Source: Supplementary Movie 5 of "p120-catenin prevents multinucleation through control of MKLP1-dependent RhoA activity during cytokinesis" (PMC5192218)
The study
The authors use human and mouse cancer cell lines to test whether p120-catenin, a protein known from cadherin-based cell-cell adhesion, has a role in cell division. The cells here are human U2OS p120-iKD cells, which carry a doxycycline-inducible shRNA against p120: without doxycycline they are the control, with it p120 is depleted.

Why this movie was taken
It is one of a pair comparing actin in non-treated (Movie 5) and doxycycline-treated (Movie 6) cells. File order and caption point to the non-treated cell, but no label in the frames gives the treatment, so treat it as unsure. Green is GFP-actin; red is H2B-mCherry, marking chromatin; overlap looks yellow to orange. Single merged panel, 100X live imaging. The printed clock runs from 00:00 to 00:44, most likely hours:minutes, over 23 frames, so about 2 min per frame. Scale bar 10 µm.

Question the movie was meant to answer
Where and when does actin accumulate as the cell goes through mitosis and cytokinesis, and how do cell shape and chromatin change meanwhile?

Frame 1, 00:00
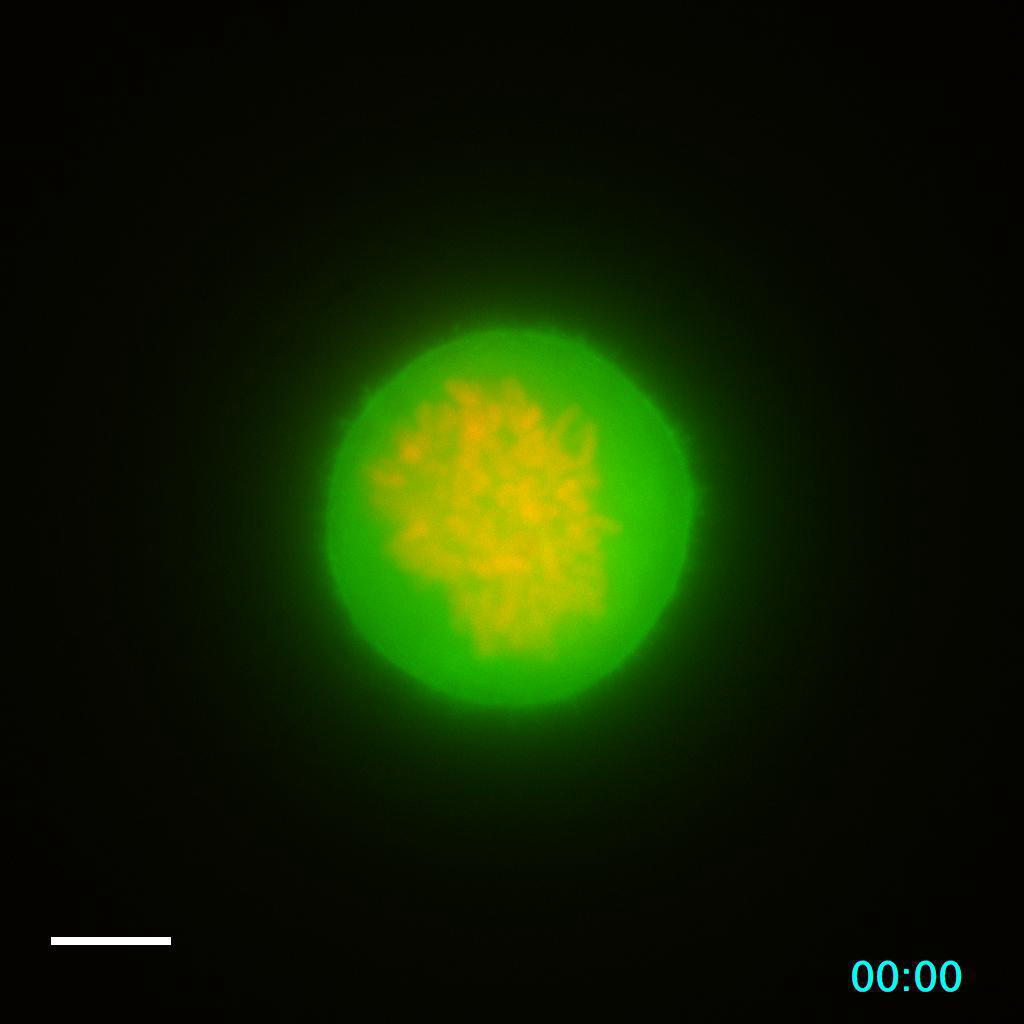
This human U2OS cell is in mitosis, most likely metaphase seen face-on or tilted: its H2B-mCherry-marked chromosomes are condensed into short rods packed into one solid mass about 23 by 18 µm, with arms projecting all round. A plate seen edge-on would be a narrow bar. Late prometaphase could look similar, but the chromosomes leave no clear space at the centre, as an early prometaphase ring often does, so the coming frames must decide. Actin signal fills the space around the chromosomes with no nuclear boundary, consistent with envelope breakdown.

The cell has rounded into a smooth sphere about 30 µm wide. In dividing animal cells generally, RhoA-driven actin and myosin II stiffen the cortex against internal pressure, giving the spindle room. Here GFP-actin is mostly diffuse, probably a large unpolymerised pool plus out-of-focus light, with only a faint, fairly even cortical rim. Fine short projections on the surface are probably microvilli or retraction fibres.

After anaphase, the spindle normally directs RhoA to the equator, where actin and myosin build a contractile ring that splits the cell. p120-catenin can influence Rho-family GTPases, so its loss might disturb this step. This cell is probably the untreated control, though the frame does not prove it. So far actin shows no equatorial enrichment and the cell no furrow.

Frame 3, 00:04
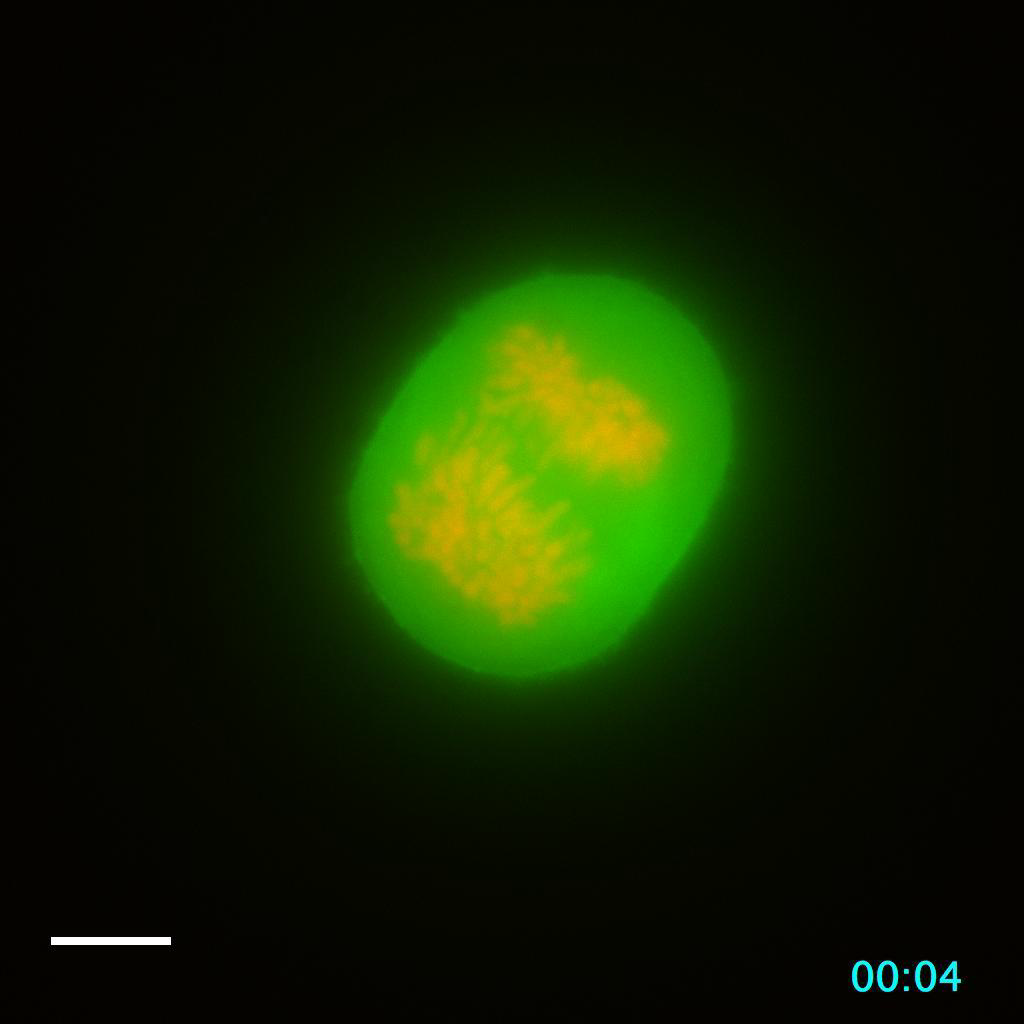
The cell has entered anaphase. Its chromosomes were still one compact, rounded mass at 00:02, and by 00:04 they form two sets with centres about 13 µm apart. In animal cells generally, APC/C triggers separase to cut cohesin, then shortening kinetochore fibres and spindle elongation pull sisters apart. Many arms trail toward the midzone, as expected when centromeres lead. A few thin strands between the sets could be late-separating arms or overlap in projection.

So prompt a separation supports the reading of the earlier mass as a metaphase plate seen face-on or tilted. Sideways separation now suggests the spindle has swung toward the image plane, though the unequal-looking sets hint that some tilt remains.

The cell has lengthened along the spindle to about 35 by 28 µm, and its equatorial flanks have flattened, probably through polar cortical relaxation and early equatorial tension. GFP-actin shows no complete equatorial band, but a short brighter streak lies just inside one flattened flank, close to the equator. It could be the first ring actin. That is uncertain, because at 00:02 a nearly as bright streak lay elsewhere, on the side that becomes a pole.

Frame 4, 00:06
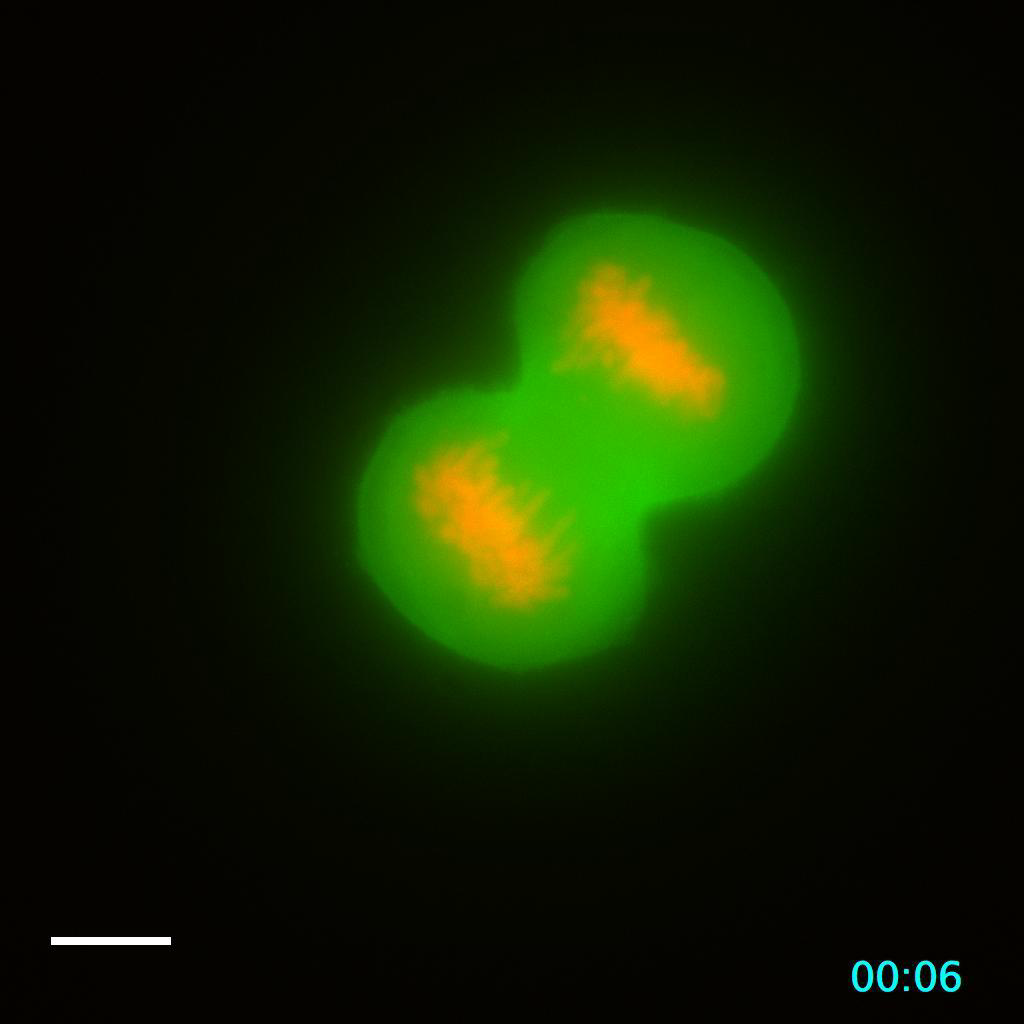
The cell has begun cytokinesis: a furrow pinches it from both sides midway between the chromosome sets, narrowing the equator from about 28 to 16 µm within one 2-minute interval. Such fast, two-sided ingression fits a working contractile ring. In animal cells generally, centralspindlin and Ect2 activate RhoA there, driving formin-built actin and myosin II.

GFP-actin is now stronger through the waist than at the poles, most clearly beside the furrow flank where a brighter streak lay at 00:04. The waist is probably thinner than the lobes, so thickness alone is unlikely to explain this, and the persistence on that flank makes early ring actin more likely. No sharp ring is resolved, and part of the signal may be diffuse actin.

The chromosome sets have moved from about 13 to 20 µm apart while the cell lengthened to about 42 µm, suggesting that spindle elongation (anaphase B) contributes. Both sets now look like similar narrow plates, supporting earlier spindle tilt. A few arms still trail toward the midzone, but no clear strand joins the sets, so the earlier ones were probably late-separating arms or overlap.

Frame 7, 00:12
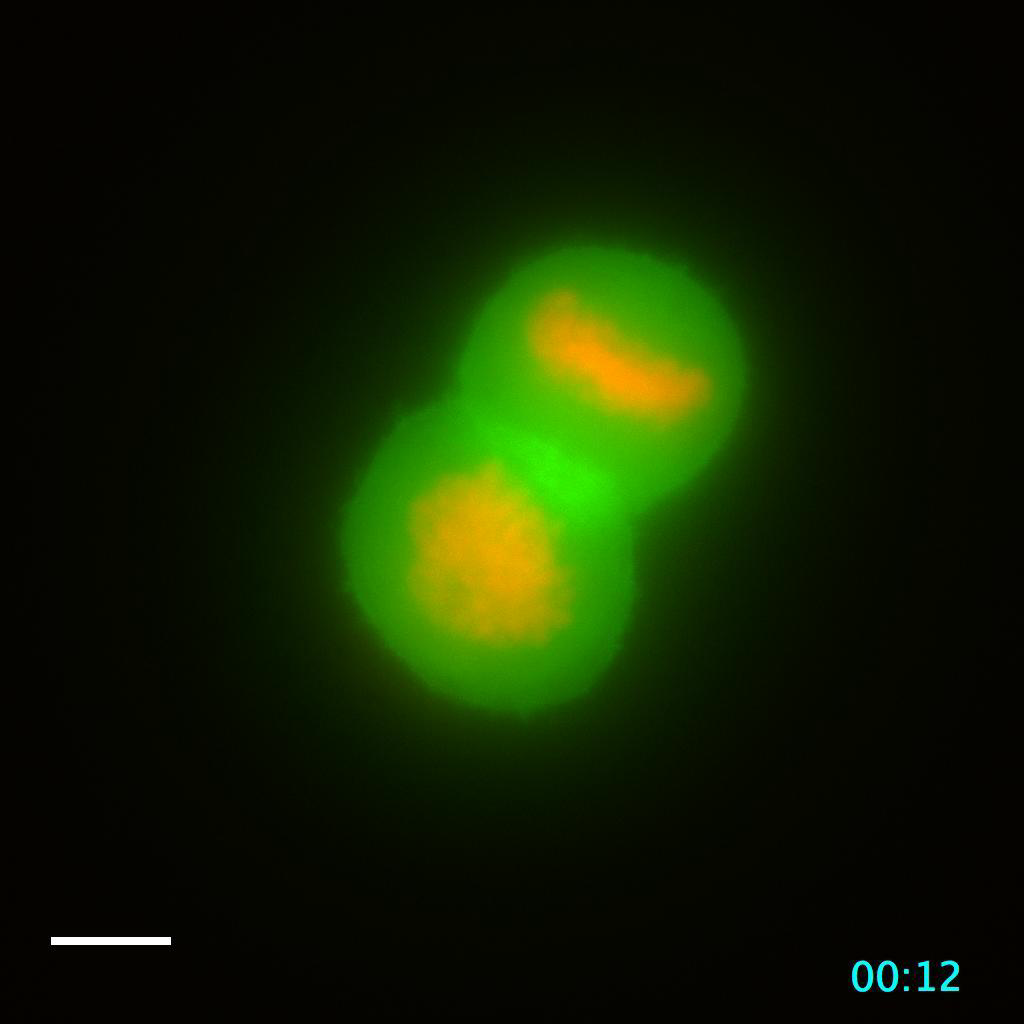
The dividing cell now concentrates actin at the cleavage site while its chromosomes move into telophase. GFP-actin brightens first toward one flank of the waist at 00:08, then by 00:10 forms a band about 10 µm long between the daughters, which is still there and slightly brighter at 00:12. RhoA-driven contractile-ring filaments probably contribute, along with actin in the new facing cortices, but the two lobes seem to overlap in this view, which also adds signal.

That overlap hides the true opening: the visible waist stays near 16 to 18 µm, so I cannot tell whether the ring has kept closing or slowed. The chromosome sets remain about 20 µm apart, so most spindle elongation probably came earlier. One set stays a bar, now slightly curved, while the other broadens into a disc, more likely a plate turning face-on as its daughter rotates than chromatin expanding. By 00:12 both sets have lost most trailing arms, as expected when telophase chromosomes compact before envelope reassembly, although focus may contribute.

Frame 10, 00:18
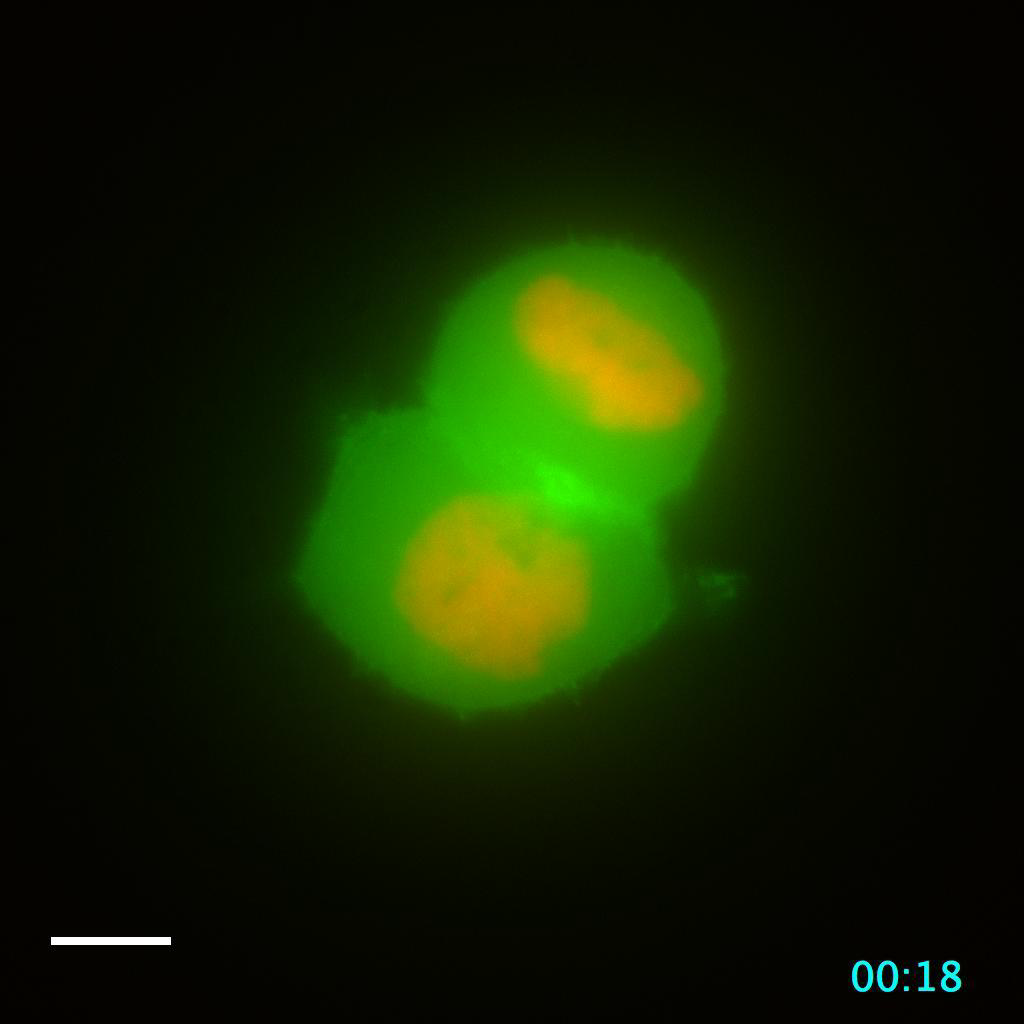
The daughters are leaving mitosis, with chromatin expanding and one cell starting to respread. Both H2B-mCherry masses swell and lose their ragged edges. The bar thickens from about 5 to 8 µm while the disc widens from about 14 to 16 µm. Growth in both views favours decondensation over rotation alone, probably alongside nuclear envelope reassembly, which is not labelled. Small chromatin-poor gaps in the disc could be early nucleoli or spaces between chromosomes.

The contractile ring has probably closed much further: the actin band between the daughters shortens to a bright focus about 6 µm long with a fainter streak. The outer waist does not narrow, fitting lobes that overlap or press together. Abscission cannot be judged here.

From 00:16 the disc-bearing daughter becomes angular, reaching about 31 µm wide from 25, and a ruffle-like actin patch appears just beyond its edge, probably a thin protrusion's tip. Cortical relaxation and Rac/Arp2/3-driven assembly commonly power such spreading. Its sister stays round, so respreading is asynchronous.

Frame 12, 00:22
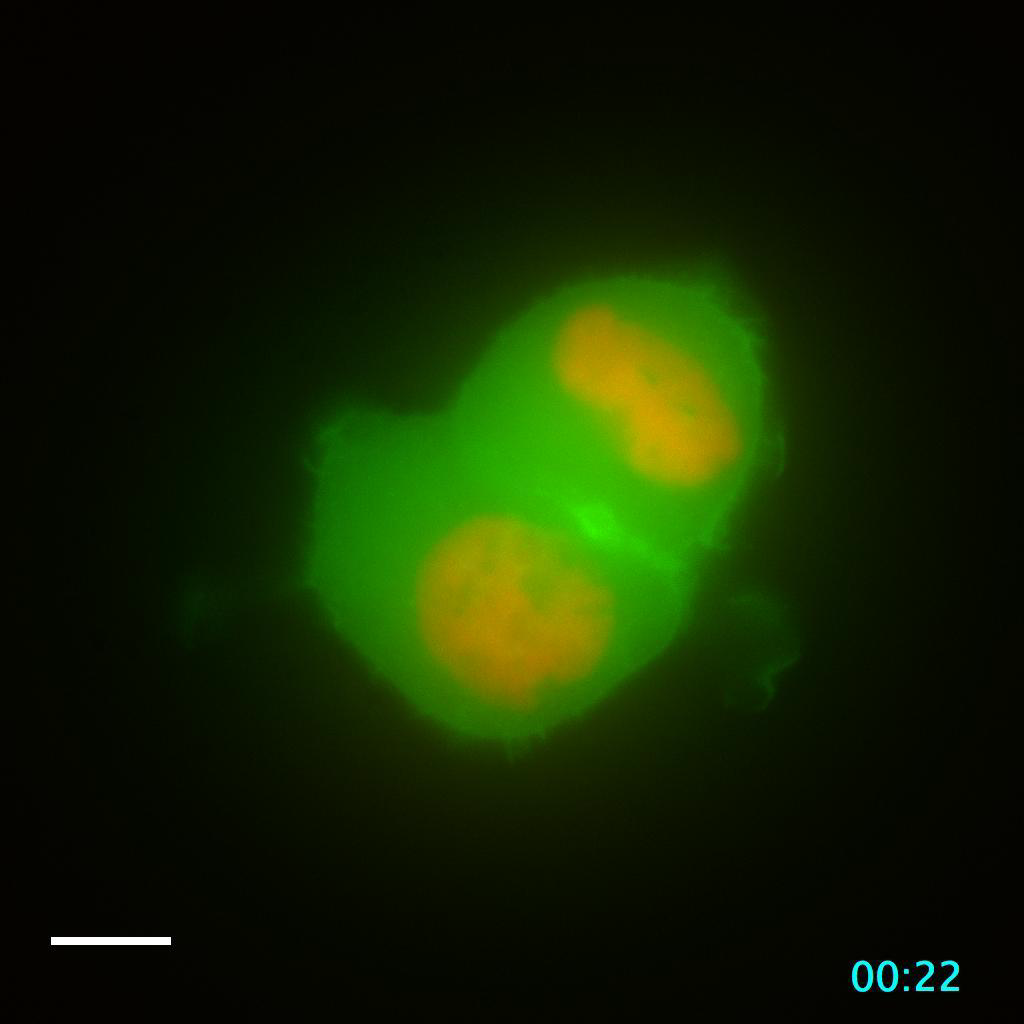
Both daughters are now respreading while cytokinesis nears the end of constriction. GFP-actin at the division site resolves into a small loop about 3–4 µm across with a dimmer centre, clear at 00:20 and still present, more flattened, at 00:22. It is probably the nearly closed contractile ring seen obliquely. A thin actin line runs from it to one flank, probably the two facing cortices seen edge-on, so a boundary between the daughters is visible here.

The two outer notches behave differently: the one where this line ends almost disappears, while the opposite one deepens slightly, from about 2 to 3 µm. A shallowing notch alone could suggest furrow regression, but the loop and the line persist and the nuclei stay about 21 µm apart, so daughters broadening against each other fits better.

The first daughter to spread sends out thin, actin-rimmed sheets on opposite sides, reaching about 10 µm beyond its thick body. Actin patches come and go at its edge, as expected of ruffling lamellipodia, though focus may contribute. Its sister loses its roundness by 00:22 and develops ruffles on the side away from the division site.

Chromatin changes little beyond smoother edges. Gaps persist in both masses, which modestly favours forming nucleoli.

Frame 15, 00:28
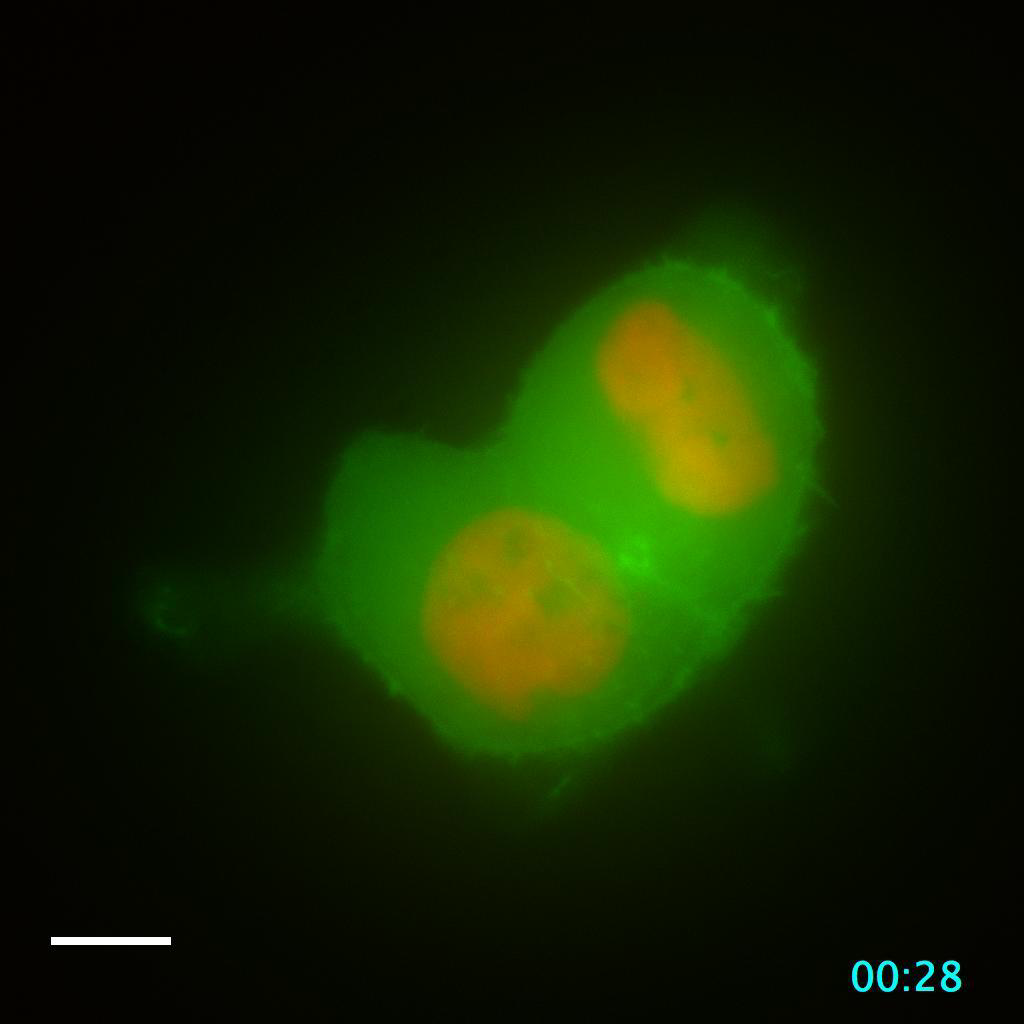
The daughters keep a narrow actin loop and a visible boundary at the division site while they spread, as expected once constriction has left an intercellular bridge. The GFP-actin loop rounds up to about 3 µm across by 00:26–00:28. It stays about 20% brighter than its surroundings, so its absolute dimming mostly follows the whole cell's gradual fading, probably bleaching. The facing-cortex line to one flank weakens but can still be followed at 00:28, with the bar-bearing daughter brighter on its side. In other cells, actin is cleared from the bridge before abscission (PMC9730121), so persistence would suit an uncut bridge. One outer notch has flattened, but the other deepens to about 4 µm and the nuclei remain 21–22 µm apart, which argues against regression.

The loop shifts by about 2–3 µm toward the flattened flank relative to the two nuclei, probably as the daughters pivot around it or pull on it unequally.

The first daughter to spread extends a narrow process to about 14 µm beyond its thick body, tipped by a ruffle, while protrusions on its other sides come and go. Its sister ruffles along its outer side.

In the disc-shaped nucleus, small gaps give way to fewer, clearer ones, and two round gaps persist in the sister nucleus. This strengthens the case for nucleoli, perhaps fusing. Fine actin strands now cross the disc, probably cortical filaments above or below it.

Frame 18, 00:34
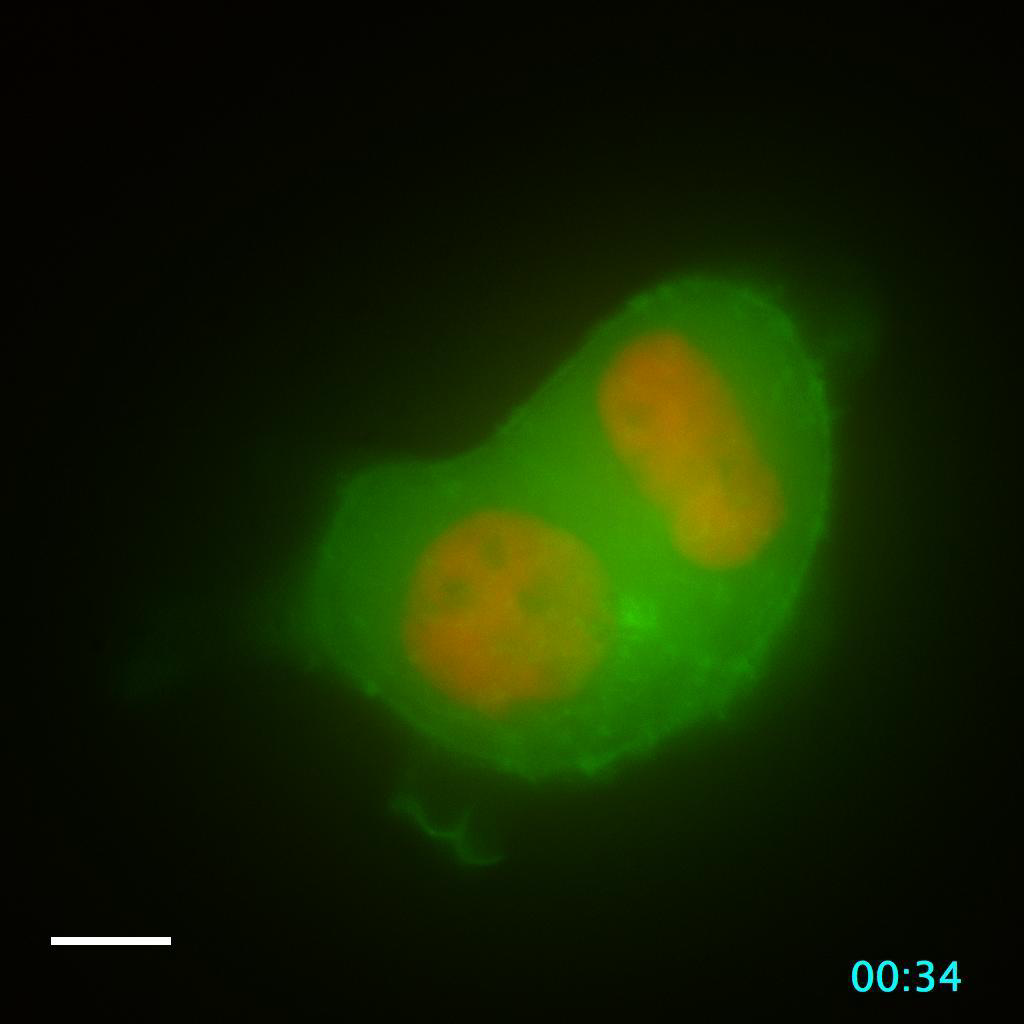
The daughters lose their visible boundary in this interval while actin at the division site persists. The line of facing cortices and the brightness step between the daughters are still partly visible at 00:30 but blend into a smooth gradient by 00:32. One outer notch has gone, but the other remains, about 3–4 µm deep. The nuclei come slightly closer, from about 21 to 20 µm, which need not mean merging: HeLa daughters can move back toward each other before abscission (PMC9730121). Overlapping, flattening daughters around a narrow bridge would look like this. A merging, binucleate cell could too, and without a membrane or midbody marker this stays open.

The division-site GFP-actin tightens at 00:30, then loosens into a patch about 3 µm across by 00:34. It remains as bright against its surroundings as before and does not spread, which still favours a bridge remnant. It drifts about 3 µm further toward the convex flank and now lies about 10 µm from the centre of the disc-shaped nucleus but 14 µm from its sister's.

Both nuclei become smoother, fitting continued interphase rebuilding. Rounded chromatin-poor gaps, three in the disc, persist as probable nucleoli.

Respreading remains exploratory: the long process fades and reappears, and a new actin-rich ruffle about 10 µm long appears beyond the disc-bearing half by 00:34, probably a lamellipodial edge.

